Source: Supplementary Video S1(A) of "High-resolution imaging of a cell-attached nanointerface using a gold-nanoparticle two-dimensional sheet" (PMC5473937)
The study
The authors use a flat, self-assembled sheet of gold nanoparticles as the imaging substrate under cells. Light excites localized surface plasmon resonance in the sheet, intended to excite fluorophores near the surface. They compare it with plain glass.

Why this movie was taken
It is a live-cell test of the substrate. NIH-3T3 fibroblasts stably expressing Venus-paxillin (paxillin, a focal-adhesion protein, fused to a fluorescent protein; bright = more signal) were seeded overnight on a gold sheet covered with 10 nm SiO2 and filmed at 37 °C under a TIRF microscope (514 nm laser, 1 mW, 500 ms exposure). Single greyscale panel. The stated duration is 140 s; no clock is printed, so the time per frame is uncertain. The companion glass video is 133 µm wide and played 50 times faster than real time; this one is probably the same. Version A is probably the one without image processing.

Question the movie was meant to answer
What can be seen of Venus-paxillin at the cell-substrate contact in living cells on this sheet, and does it change over time?

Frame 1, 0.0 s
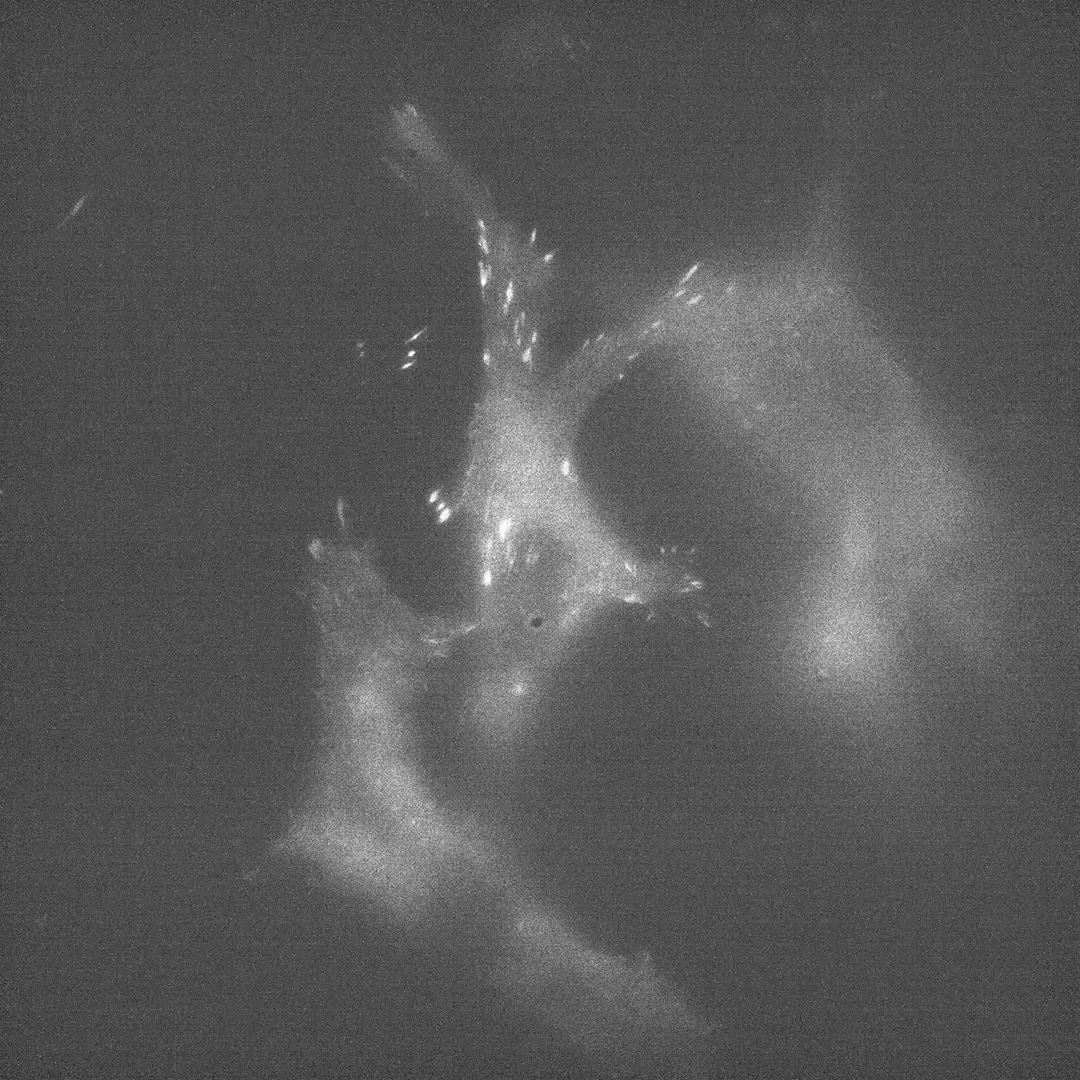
These fibroblasts grip the silica-coated gold sheet through focal adhesions, where integrins bind matrix adsorbed on the surface and link it to contractile actin bundles. Paxillin is a scaffold on the cytoplasmic side of these links, exchanging between the adhesions and a soluble pool. In migrating fibroblasts, small adhesions form under advancing edges, then disassemble or elongate under actomyosin tension, and rear adhesions slide or release. The movie asks whether that turnover can be followed on this substrate.

At this moment the central cell is spread and already anchored, as expected after overnight seeding. Its Venus-paxillin is concentrated in elongated plaques, probably 2-3 µm long if the field is 133 µm wide, along the narrow upper arm, beneath the body and on the left flank. Their alignment with the arm suggests pulling along its axis. The short right-hand protrusion carries smaller, fanned-out adhesions, perhaps younger ones, though one frame cannot show whether it is advancing. Isolated plaques farther left probably sit under thin lamella or dim cells.

The haze across cell bodies is probably soluble paxillin, some above the contact plane. The right-hand cell is mostly haze, with plaques resolved mainly along the arm reaching toward the central cell, so much of it may lie farther from the surface.

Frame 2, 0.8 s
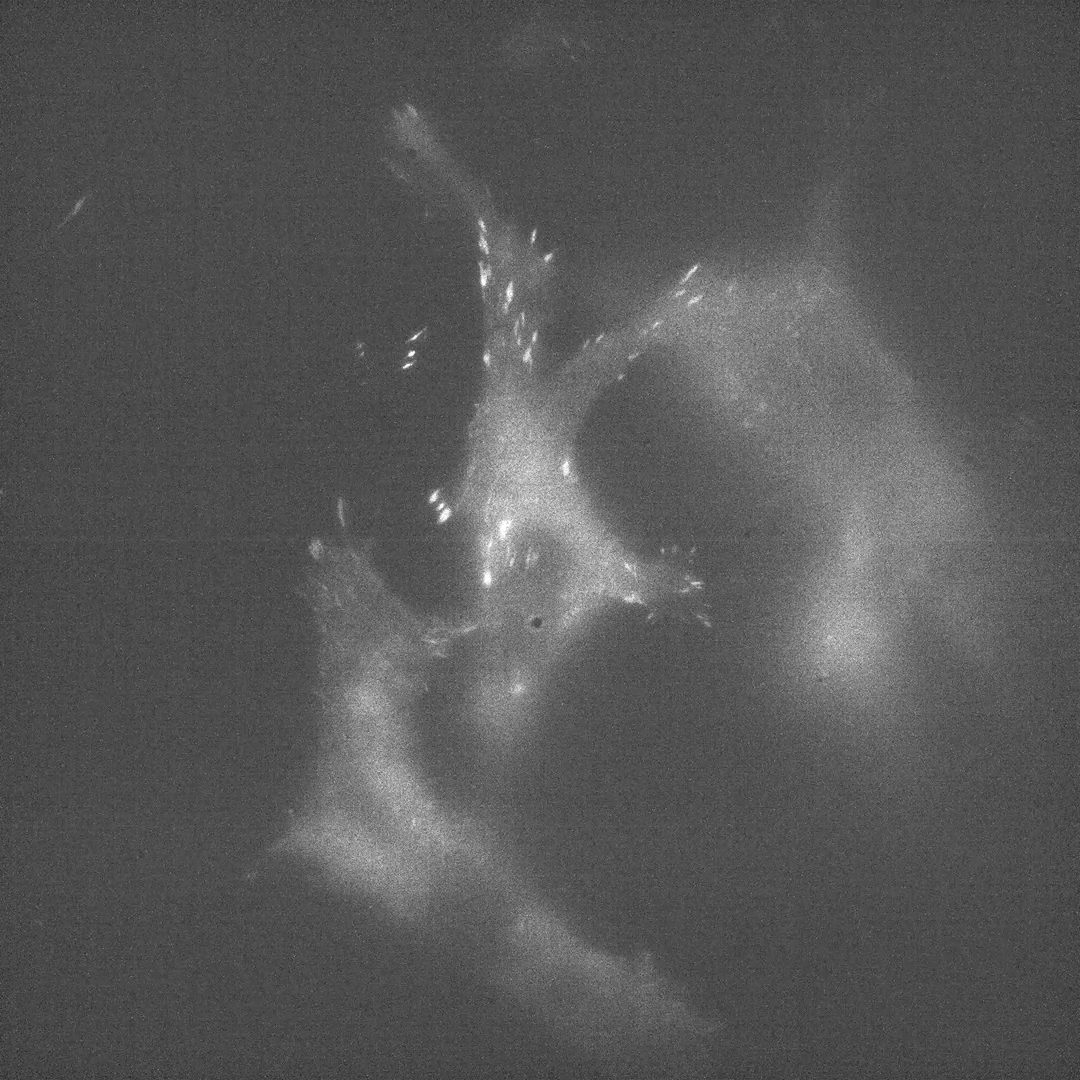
The fibroblasts keep their grip, with no focal adhesion clearly forming, sliding or disassembling over this interval. The Venus-paxillin plaques in the central cell's upper arm, beneath its body and on its left flank hold their positions and orientations. So does the fan of small adhesions on its right-hand protrusion, giving no sign yet that this edge is advancing. The right-hand cell's arm also keeps its row of plaques, while the diffuse signal over its body differs only subtly, too little to call a shape change.

Stable plaques do not mean static molecules: in other fibroblasts, paxillin recovers with half-times of seconds to tens of seconds (PMC6639384), while whole adhesions turn over across minutes (PMC3136503). Steady intensity would therefore fit balanced binding and release, which this movie cannot resolve. The 0.8 s label is probably real time, since a half-second exposure fits one frame every 0.8 s, and that is far too short for an adhesion to remodel.

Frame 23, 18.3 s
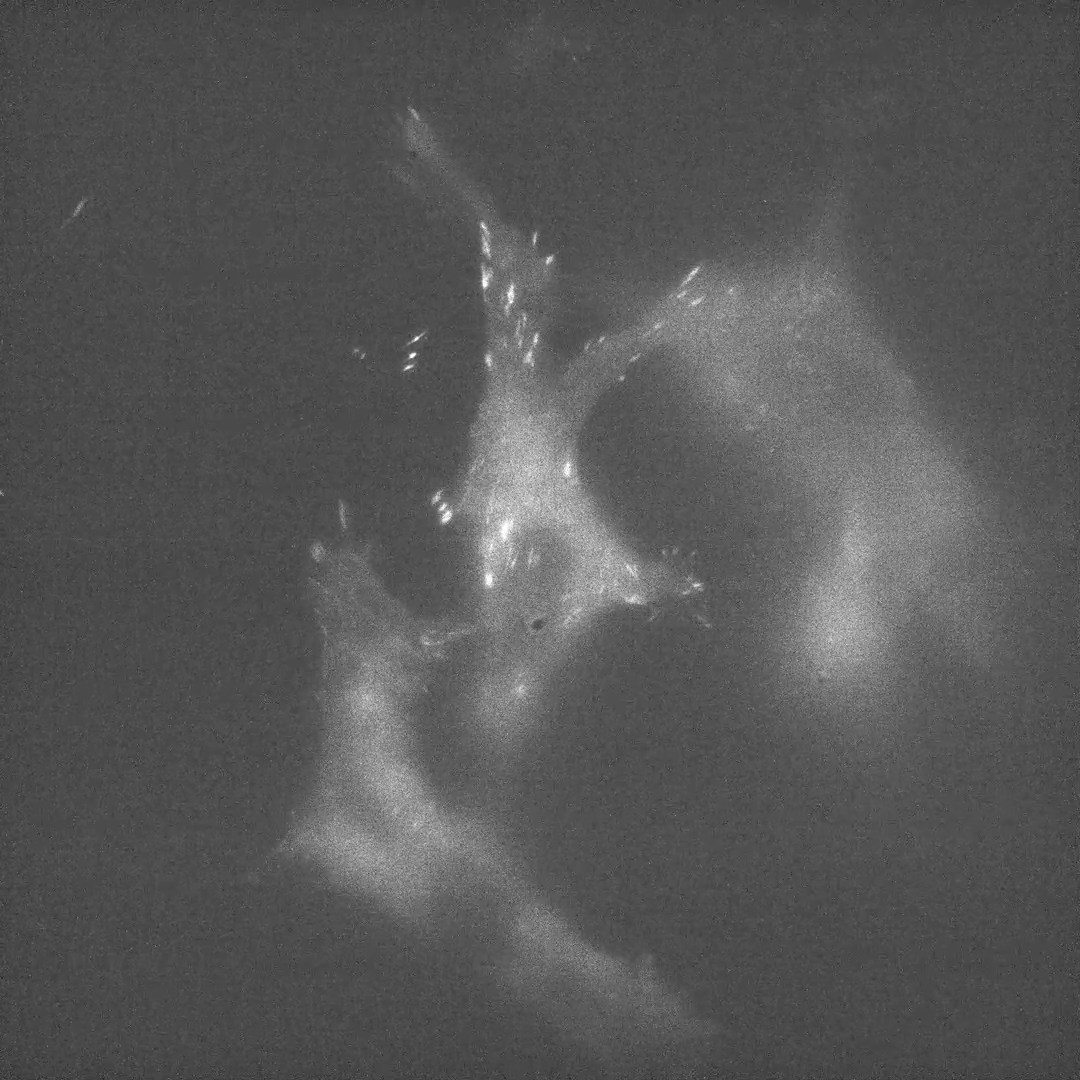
The fibroblasts keep nearly all their contacts, but the thin strand joining the lower-left and central cells is being drawn back. Once the slight drift shared by the field is allowed for, the hooked Venus-paxillin contact at its base has moved about 1 µm toward its own cell, and the strand's far end beside the central cell has weakened. The central cell's plaques keep their spacing along the upper arm, under the body and in the fan on the right-hand protrusion. That protrusion has not advanced, so its small adhesions still cannot be called young.

The upper arm's faint, forked tip is narrowing toward a single streak, which could be an early retraction. The outermost plaque of the left-flank cluster fades more than its neighbours, so bleaching alone is a poor explanation there. The right-hand cell's thick, hazy centre has also shifted nearly 2 µm toward its arm while the arm's plaques stay put, so its contents move over fixed adhesions.

Such a mix, with plaques unmoved and only thin margins changing, fits 18 s of real time better than the 15 min that 50-fold playback would mean: in other NIH-3T3 cells most paxillin adhesions last under ten minutes (PMC3136503).

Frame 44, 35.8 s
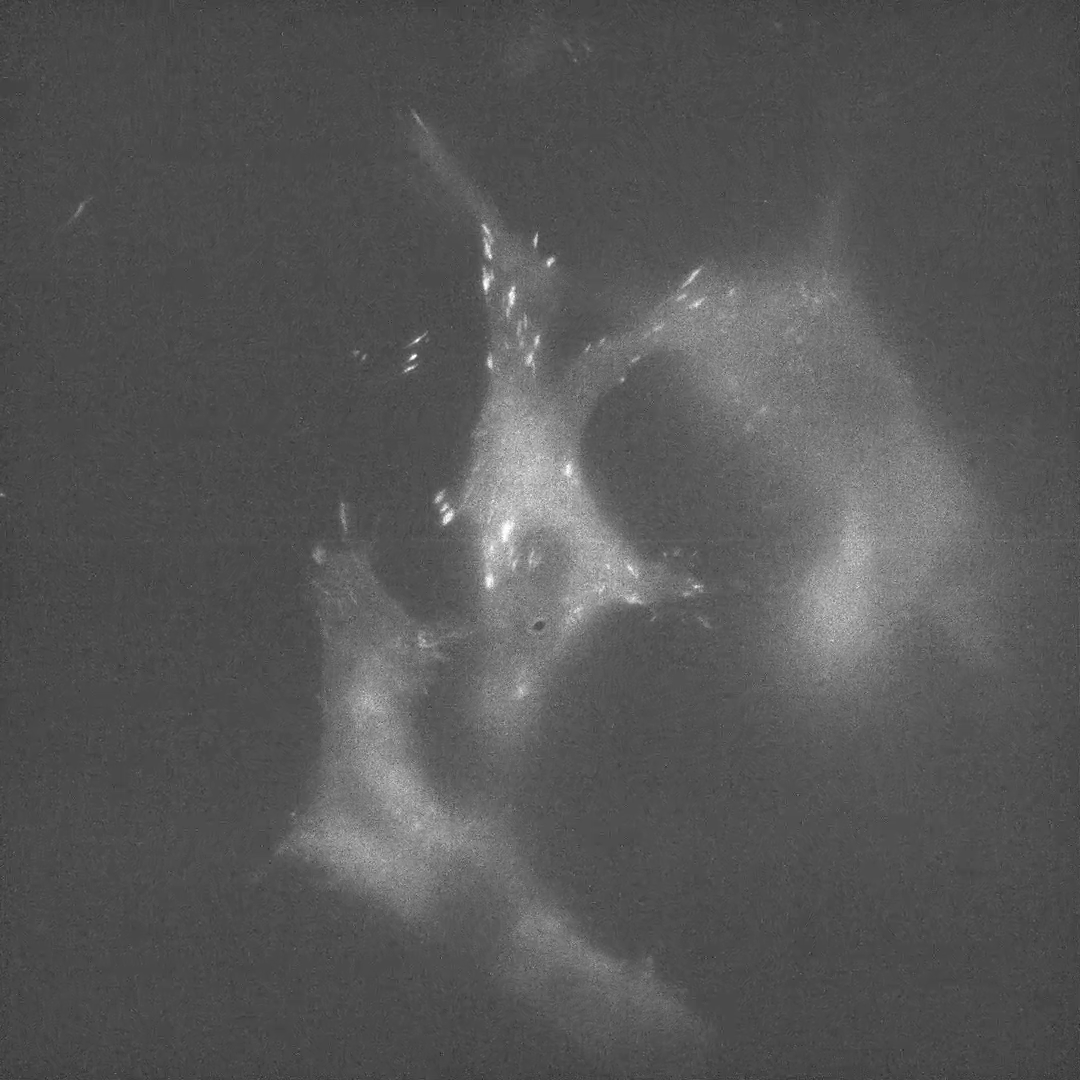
The central cell is probably withdrawing the end of its upper arm while holding its main anchorage. The narrowing suspected earlier has continued: the broad, faint end is now a thin strand ending in a narrow Venus-paxillin streak that has barely moved. Nearby plaques remain sharp, so focus alone is a poor explanation. Membrane and cytoplasm may be drawing back along a line still tethered at its tip, like the retraction fibres of other fibroblasts; net migration is not visible.

The strand between the lower-left and central cells fades further, while the hooked contact at its base keeps its strength, so the lower-left cell is probably giving up its link to its neighbour. The right-hand cell's hazy centre creeps another 2 µm toward its arm. Plaques under the central cell and along its arm stay almost in place, so these adhesions still resist traction. Some small adhesions in the right-hand fan look weaker, but bleaching could explain this as well as paxillin loss, and that edge has not advanced.

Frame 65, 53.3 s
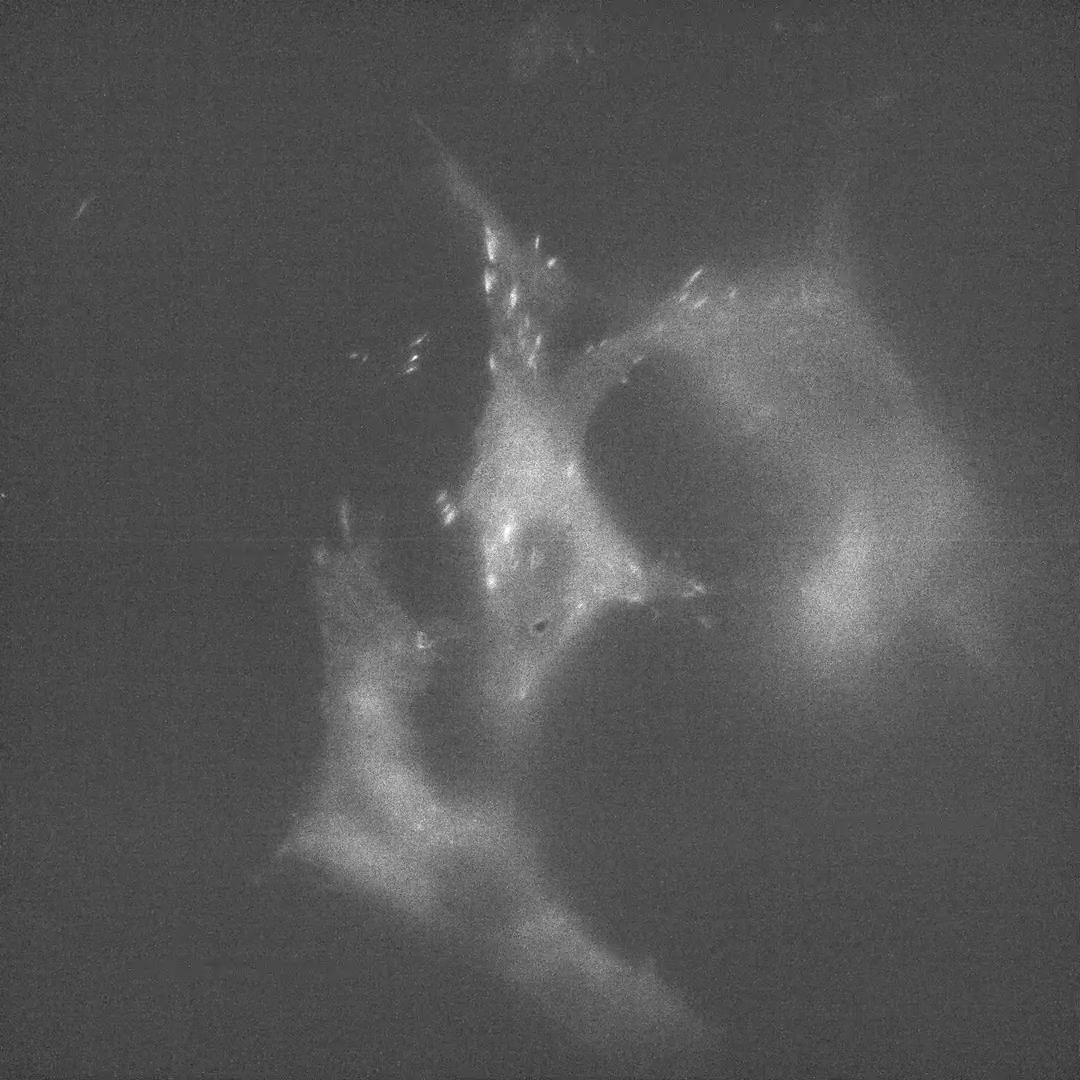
The central cell now pulls its upper arm in quickly: the diffuse signal draws back about 6 µm toward the arm's base, leaving a faint fibre beyond it. The Venus-paxillin streak at the tip first slides inward by nearly 2 µm and then fades almost away. Sliding before loss suggests that the last anchor was slipping under load as it disassembled, letting contractile or membrane tension pull the arm in. The fibre still reaches nearly as far as before, so full release is not shown.

The right-hand protrusion is also losing contacts: its upper small adhesions fade almost to background while the outermost plaque remains in place, leaving a narrower spike. Selective loss without sliding fits disassembly in place, which weakens my early idea that this fan marked a young, advancing edge. The cell's lower end is tapering as well, from a broad lobe toward a paxillin spot.

The larger plaques along the arm's base and beneath the body persist, so the main anchorage holds. The strand between the central and lower-left cells is nearly gone, whereas the hooked contact at its base brightens and is drawn farther into the lower-left cell, so that loss is local. Elsewhere many plaques look slightly dimmer or softer, so bleaching and focus probably contribute to the weaker losses.

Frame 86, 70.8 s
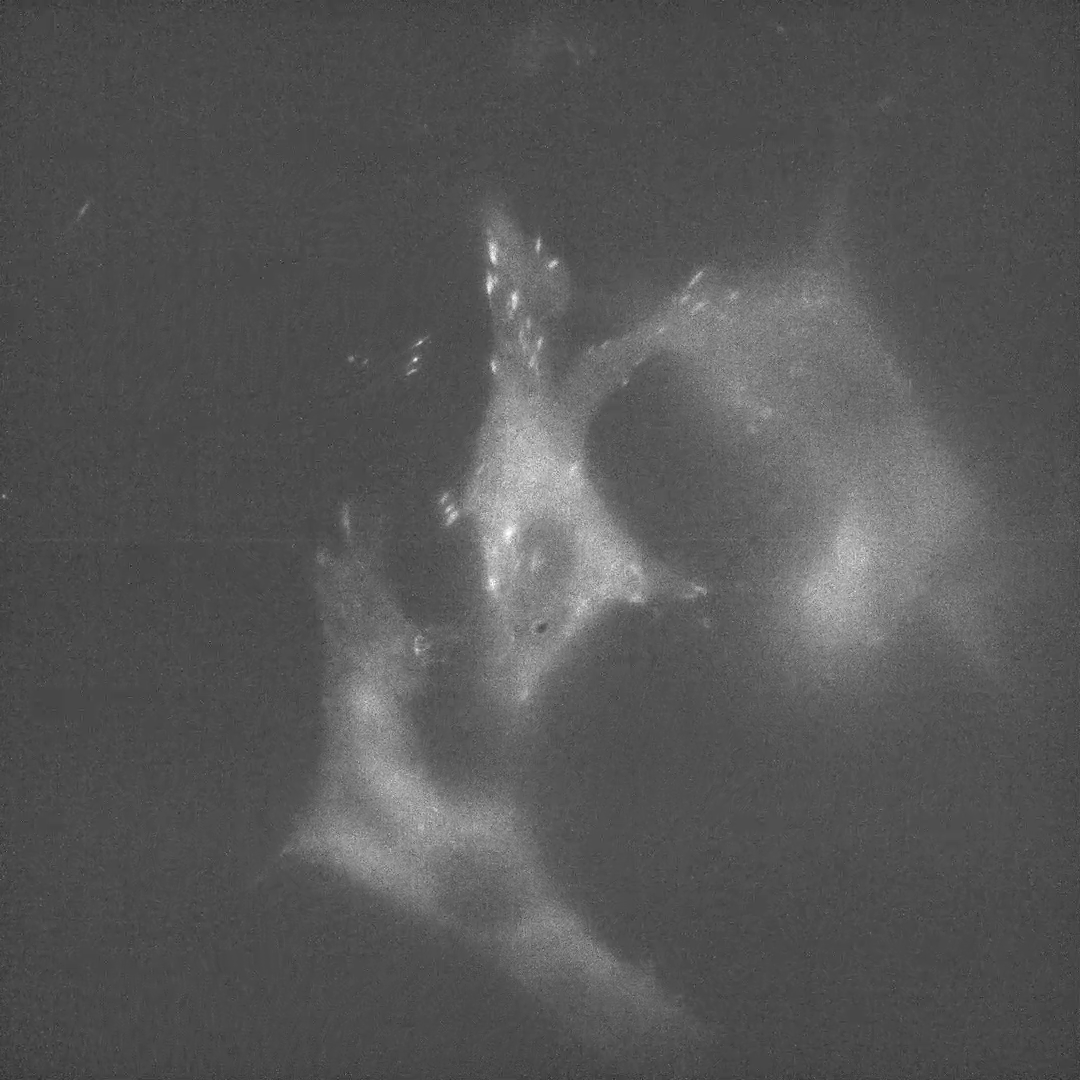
The central cell has now released its upper arm beyond the main adhesions. The cytoplasm draws back another 6 µm or so at a fairly steady pace, to a blunt stub just past the uppermost Venus-paxillin plaques, while the outlying fibre fades where it lay; no new adhesion forms where the tip had been. Loss of the distal anchor probably let cortical contraction and membrane tension draw the arm inward. The base is not untouched: the uppermost plaque loses its outer half and is left as a shorter, compact plaque that now marks the cell's end. A soft lobe beside the plaques is better defined, perhaps withdrawn cytoplasm or a small lamella.

The right-hand protrusion has narrowed to a spike ending at its outermost plaque, continuing adhesion loss without visible withdrawal of its tip. The lower end keeps tapering toward its paxillin spot, so the cell is losing spread area at several margins at once.

If the field is 133 µm wide, the arm shortens at about 0.35 µm/s in real time. A steady pull-back over many seconds, without a snap, suggests contraction working against viscous drag or against remaining weak contacts, though neither is measured here.

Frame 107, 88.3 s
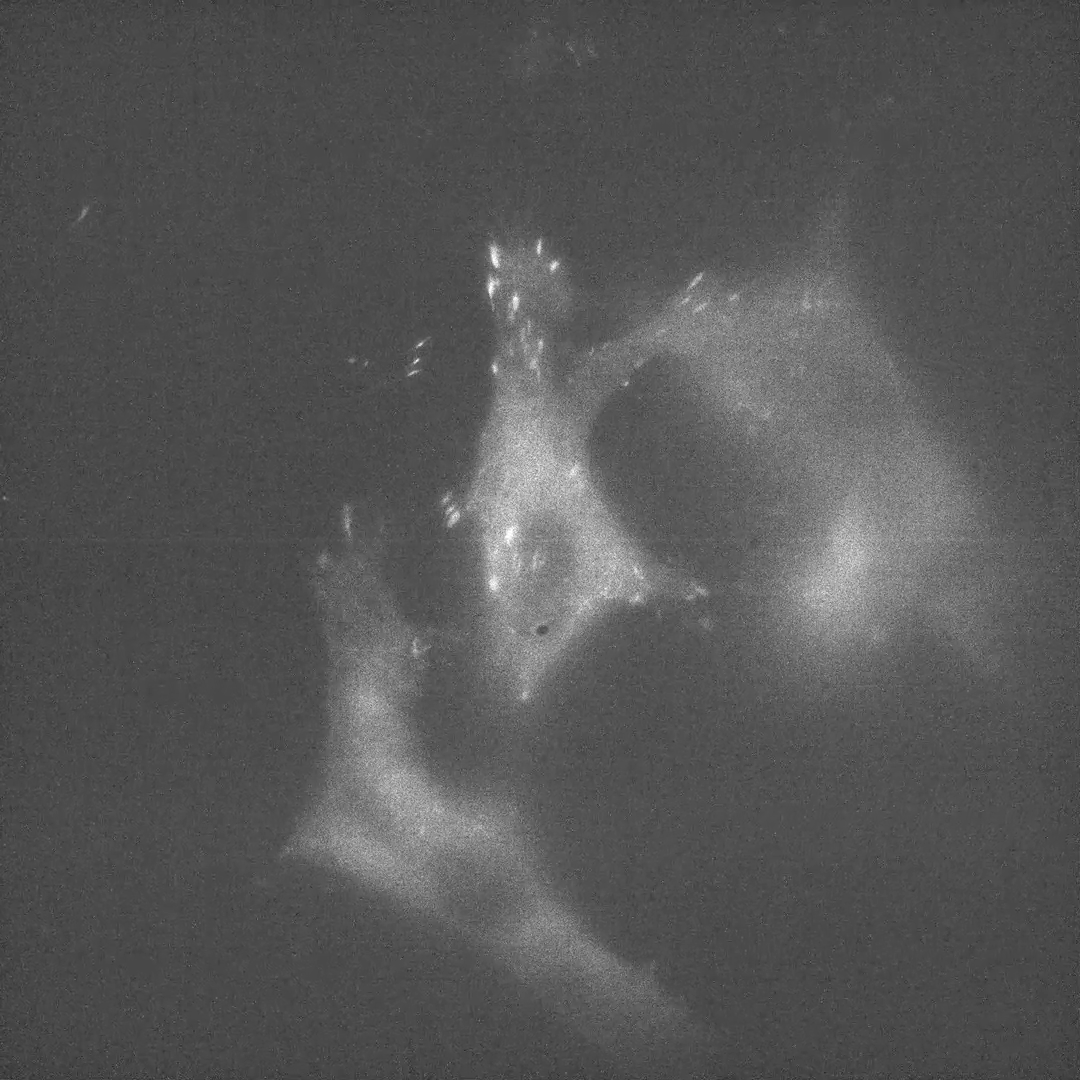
The central cell has almost finished withdrawing its upper arm back to the main adhesions. The stub beyond the uppermost Venus-paxillin plaques shrinks away early in the interval, leaving a blunt end held between plaques on either side. With a 133 µm field, this last withdrawal is only about 3 µm, about half that of the previous interval, as expected when a retracting edge meets firm anchorage. The anchorage yields a little: the outermost plaques on both sides creep inward by a few tenths of a micrometre without disappearing, so their integrin-actin links probably slip slightly as they take the load. Sliding of this kind is known in both migrating and stationary cells (PMC6639384). No new adhesions appear beyond the blunt end, so the cell has not begun re-extending there.

The plaques look crisper, but so do some isolated ones on the left, so better focus is likelier than adhesion strengthening. The right-hand spike keeps its outermost contact without advancing. At the lower-left cell's upper edge, a very faint second streak is just discernible beside the outermost plaque, perhaps a new contact.

